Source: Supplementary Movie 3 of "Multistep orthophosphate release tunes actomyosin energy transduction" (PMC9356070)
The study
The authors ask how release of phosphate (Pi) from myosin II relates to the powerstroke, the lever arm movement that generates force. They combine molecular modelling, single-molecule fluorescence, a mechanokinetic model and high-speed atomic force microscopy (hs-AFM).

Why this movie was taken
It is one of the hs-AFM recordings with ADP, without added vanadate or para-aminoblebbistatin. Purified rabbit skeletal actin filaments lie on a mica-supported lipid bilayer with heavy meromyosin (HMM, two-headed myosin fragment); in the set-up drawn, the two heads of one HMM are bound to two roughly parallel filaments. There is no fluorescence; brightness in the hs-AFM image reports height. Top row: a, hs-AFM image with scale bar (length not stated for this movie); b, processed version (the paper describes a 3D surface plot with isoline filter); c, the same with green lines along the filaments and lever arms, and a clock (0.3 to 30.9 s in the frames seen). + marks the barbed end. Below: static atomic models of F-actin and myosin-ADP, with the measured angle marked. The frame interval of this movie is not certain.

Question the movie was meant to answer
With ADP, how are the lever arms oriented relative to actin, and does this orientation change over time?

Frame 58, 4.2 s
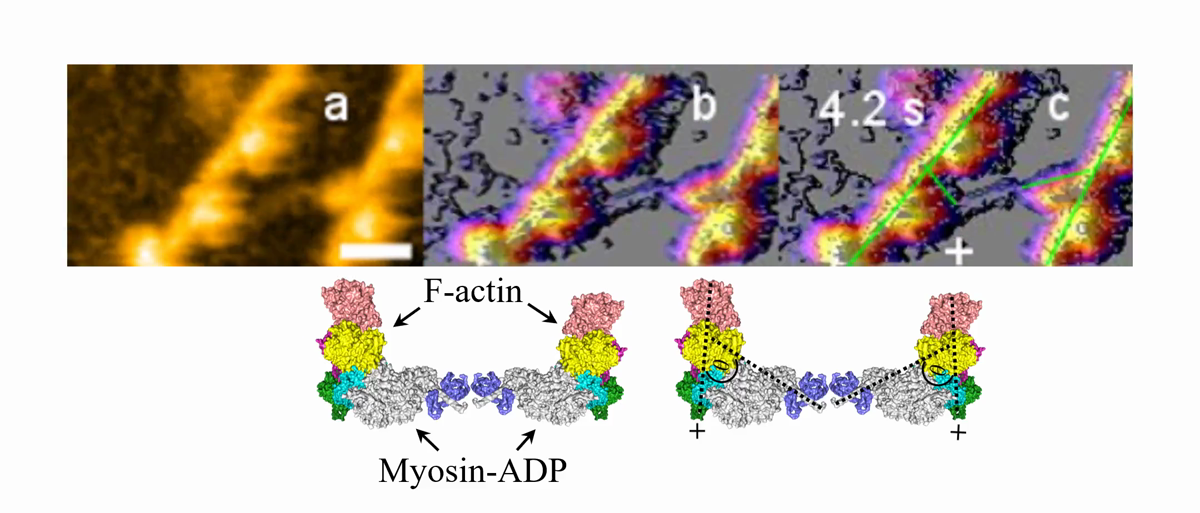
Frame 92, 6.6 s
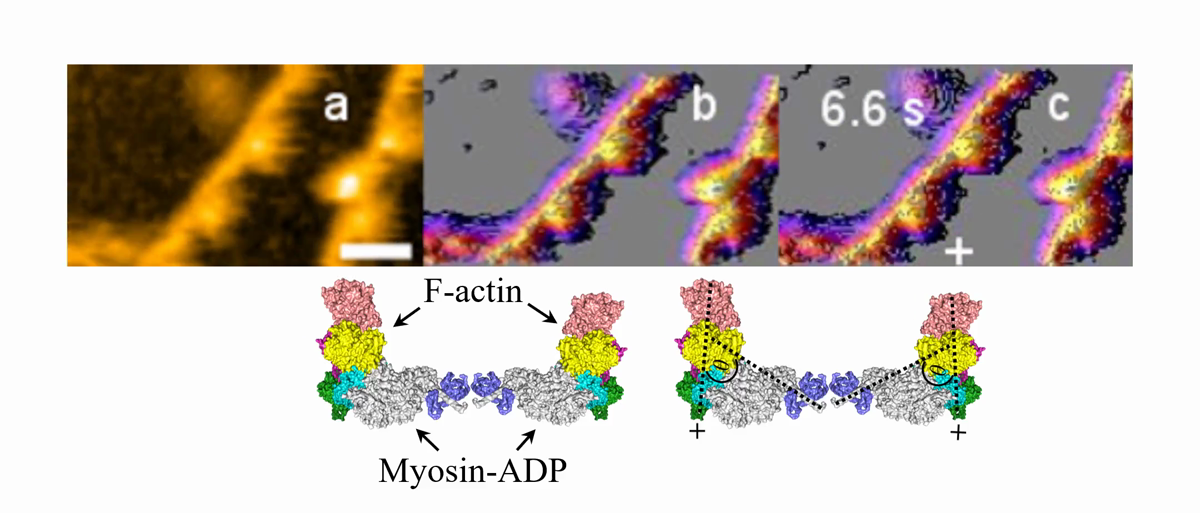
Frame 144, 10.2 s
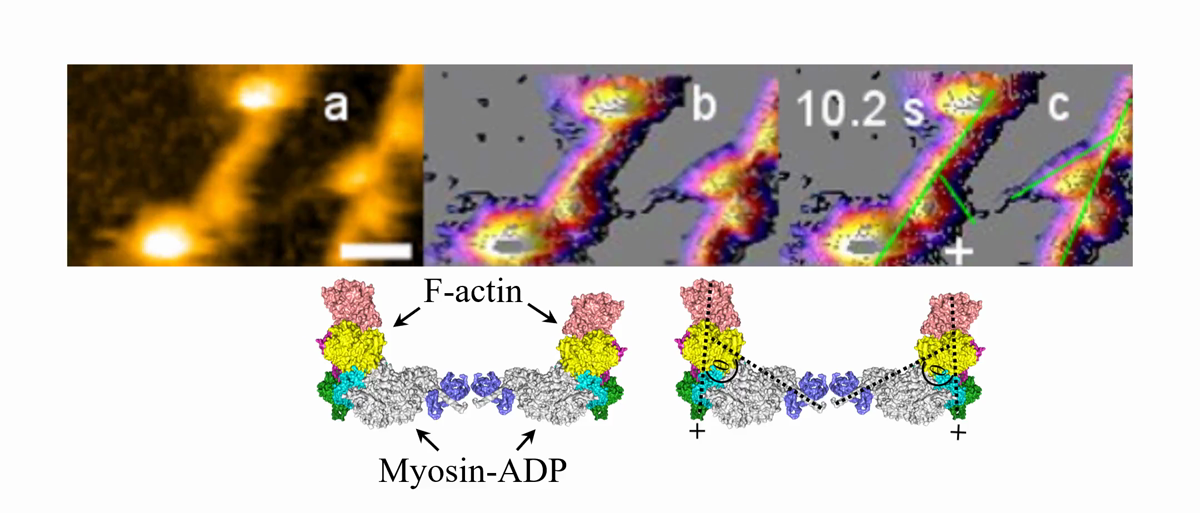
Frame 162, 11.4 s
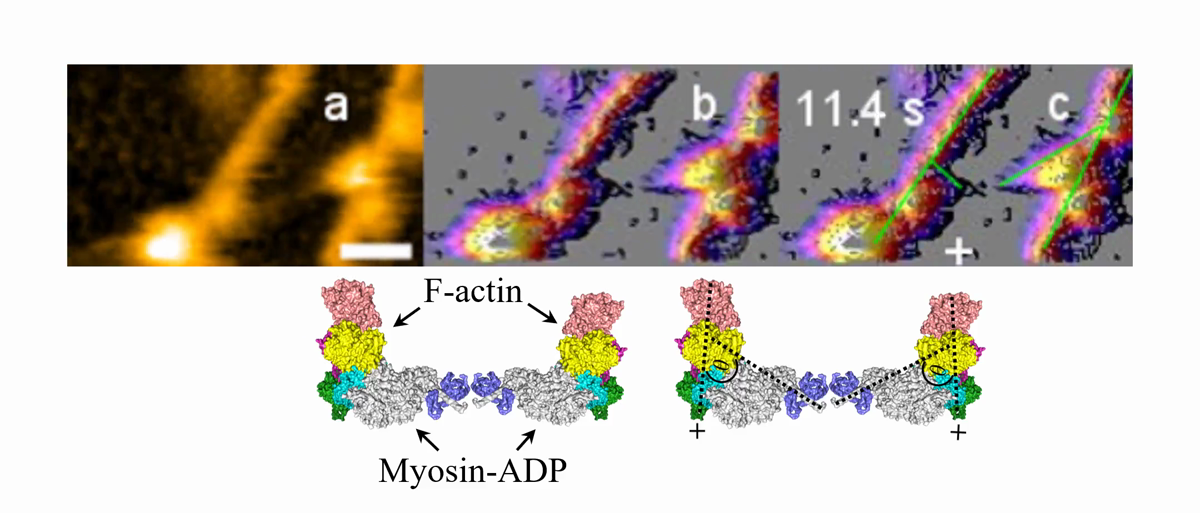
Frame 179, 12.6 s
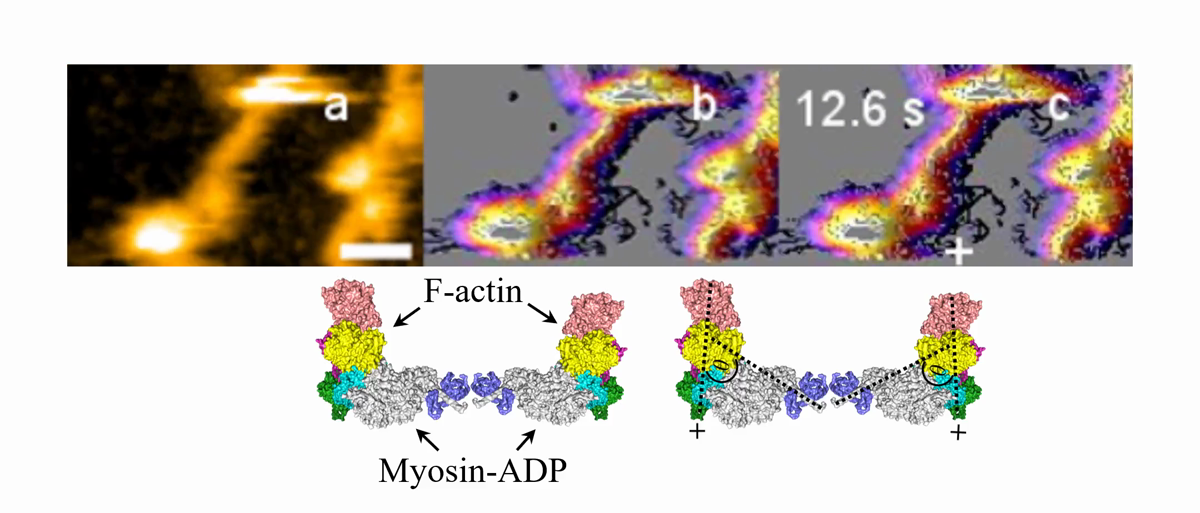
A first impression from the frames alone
The bridge may be longer than two heads can span, suggesting opened proximal S2 or two overlapping HMMs. Seen: the traced arms usually end short of each other, and a thin low strand covers a substantial extra distance, bowing toward the barbed end at 30.9 s. By rough reading of the images, the head-to-head span is about one and a half times the spacing of neighbouring lobes on a filament. Established: the actin half-pitch is about 36 nm and a myosin head is roughly 16-19 nm long. Inference: if the lobe spacing is one half-pitch, two heads end to end would not cover the gap, so the thin strand would need to be separated proximal coiled coil (S2), or tails of two HMMs meeting. The drawn model shows the heads nearly touching at their ends and does not explain this extra length. Strain-dependent S2 opening would add compliance and could let the arms fluctuate.

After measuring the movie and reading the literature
Gap between filaments exceeds two myosin heads
In one pair of actin filaments lying about 59 nm apart, wider than two myosin heads can reach, a thin low strand joins the heads most clearly in the last five seconds, so the drawn picture of two lever arms meeting leaves part of the bridge, probably myosin tail, out.

The study reads lever arm angles from HMM whose two heads hold two neighbouring actin filaments, and draws the arms meeting. The first reader asked whether two heads are long enough. In this filament pair they are not; whether a strand always fills the gap is less sure.

The legend gives a 30 nm bar, 150 nm scan width and 3.3 frames per second. On the authors' own green lines the filaments are 58.6 nm apart, or 56.3 nm if the panel is stretched, and more than 46 nm apart in 60 of 60 traced images with either scale. About 46 nm is the most two 19 nm heads could reach (inference from established head length). The right arm is traced longer than 23 nm in 58 of 60 images, the left in 41, and the tips remain more than 10 nm apart in 55. All these images are one filament pair with at least two bridges.

The strand is weaker evidence. With the same estimator at real and shifted positions, it is unbroken above noise in 22 of 60 images against 24 of 320 shifted positions. From 26.4 to 30.9 s it is clear: 8 of 15 against 0 of 82, and the average shows a thin, nearly straight line at about a quarter of the filament's level. From 10 to 20 s it is moderate, 12 of 23 against 23 of 122. In the other two periods, 2 of 22 images, it is not shown. My first control was unfair and overstated it.

Movie 10 has a pair 55.6 nm apart in 120 of 120 images, perhaps the same filaments. A strand is visible by eye, but an automatic search found an unbroken straight one in only 1 of 120. In a close pair, 28.9 nm apart, bridges are thick. Movie 8 shows one possible strand, unmeasured.

The most economical reading is that myosin tail, S2, is in the firm strand. The legends name S2, but the figures and passages read draw, trace or plot lever arms only. The arrangement is untested. Ordinary tail on the bilayer, or two tails meeting, needs no strain; opened proximal S2 would also do. Split-head myosins are known in muscle with thin filaments about 26 nm apart, and S2 uncoiling is an old proposal. What remains is the measured mismatch and a caution: in this wide gap, traced lines are not purely lever arms.

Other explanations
1. Opened proximal S2 in one HMM (25%). For: strand runs between head tips; S2 uncoiling has been proposed for two-headed binding. Against: needs 10-20 nm of separated chain, which should be fainter than coiled coil.
2. Tail of one HMM crossing, or tails of two meeting (50%). For: no distortion needed; many HMMs present. Against: needs the tail to lie between head tips.
3. Two heads only (under 8%). Against: separation in 60 of 60.
4. Wrong scale (about 7%). Panel aspect is 1.77, not 2; but bar, scan width and panel width agree and the other vertical scale still gives 60 of 60. Movie 10 has its own isotropic scale and gives 55.6 nm.
5. Scan streak, noise or other material (about 10%). For: shifted positions at 10-20 s also pass in 23 of 122, and streaks are visible then. Against: 0 of 82 at 26.4-30.9 s, oblique, survives averaging.

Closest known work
Nearest: PMC8054911 (opened at passages), tomography of rigor skeletal sarcomeres: a rare split-head myosin with its two heads on two different thin filaments; thin filaments about 26 nm apart there; S2 seen in various conformations. Same: one myosin between two filaments. Differs: spacing half of that here; native muscle, not isolated HMM with ADP. PMC11358558 (opened at passages): review stating that two-headed binding was thought to need S2 uncoiling or S1 distortion. PMC9356070 (source, opened): names S2 in legends, no length. PMC137499 (Chakrabarty 2002) was not available. The authors' earlier hs-AFM paper (reference 50) was not found and not read, and could already report this. Left as new: the measured mismatch, a 56-59 nm gap with a thin strand across it.

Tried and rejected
Whole-panel least-cost path: ran through the letter 'a' at 10-20 s. Strand against straight-line control: unfair to the control, replaced by a check, which lowered the claim. Automatic strand search in Movie 10 panel 2: 1 of 120, kept as evidence against; its count for panel 1 used an absolute level and is not used. Pixel-grid spectrum: uninformative. Height in nm: not possible. One molecule throughout the movie: dropped, attachment changes at 20.4 s. First reader's idea that S2 opening lets arms fluctuate: no test made.

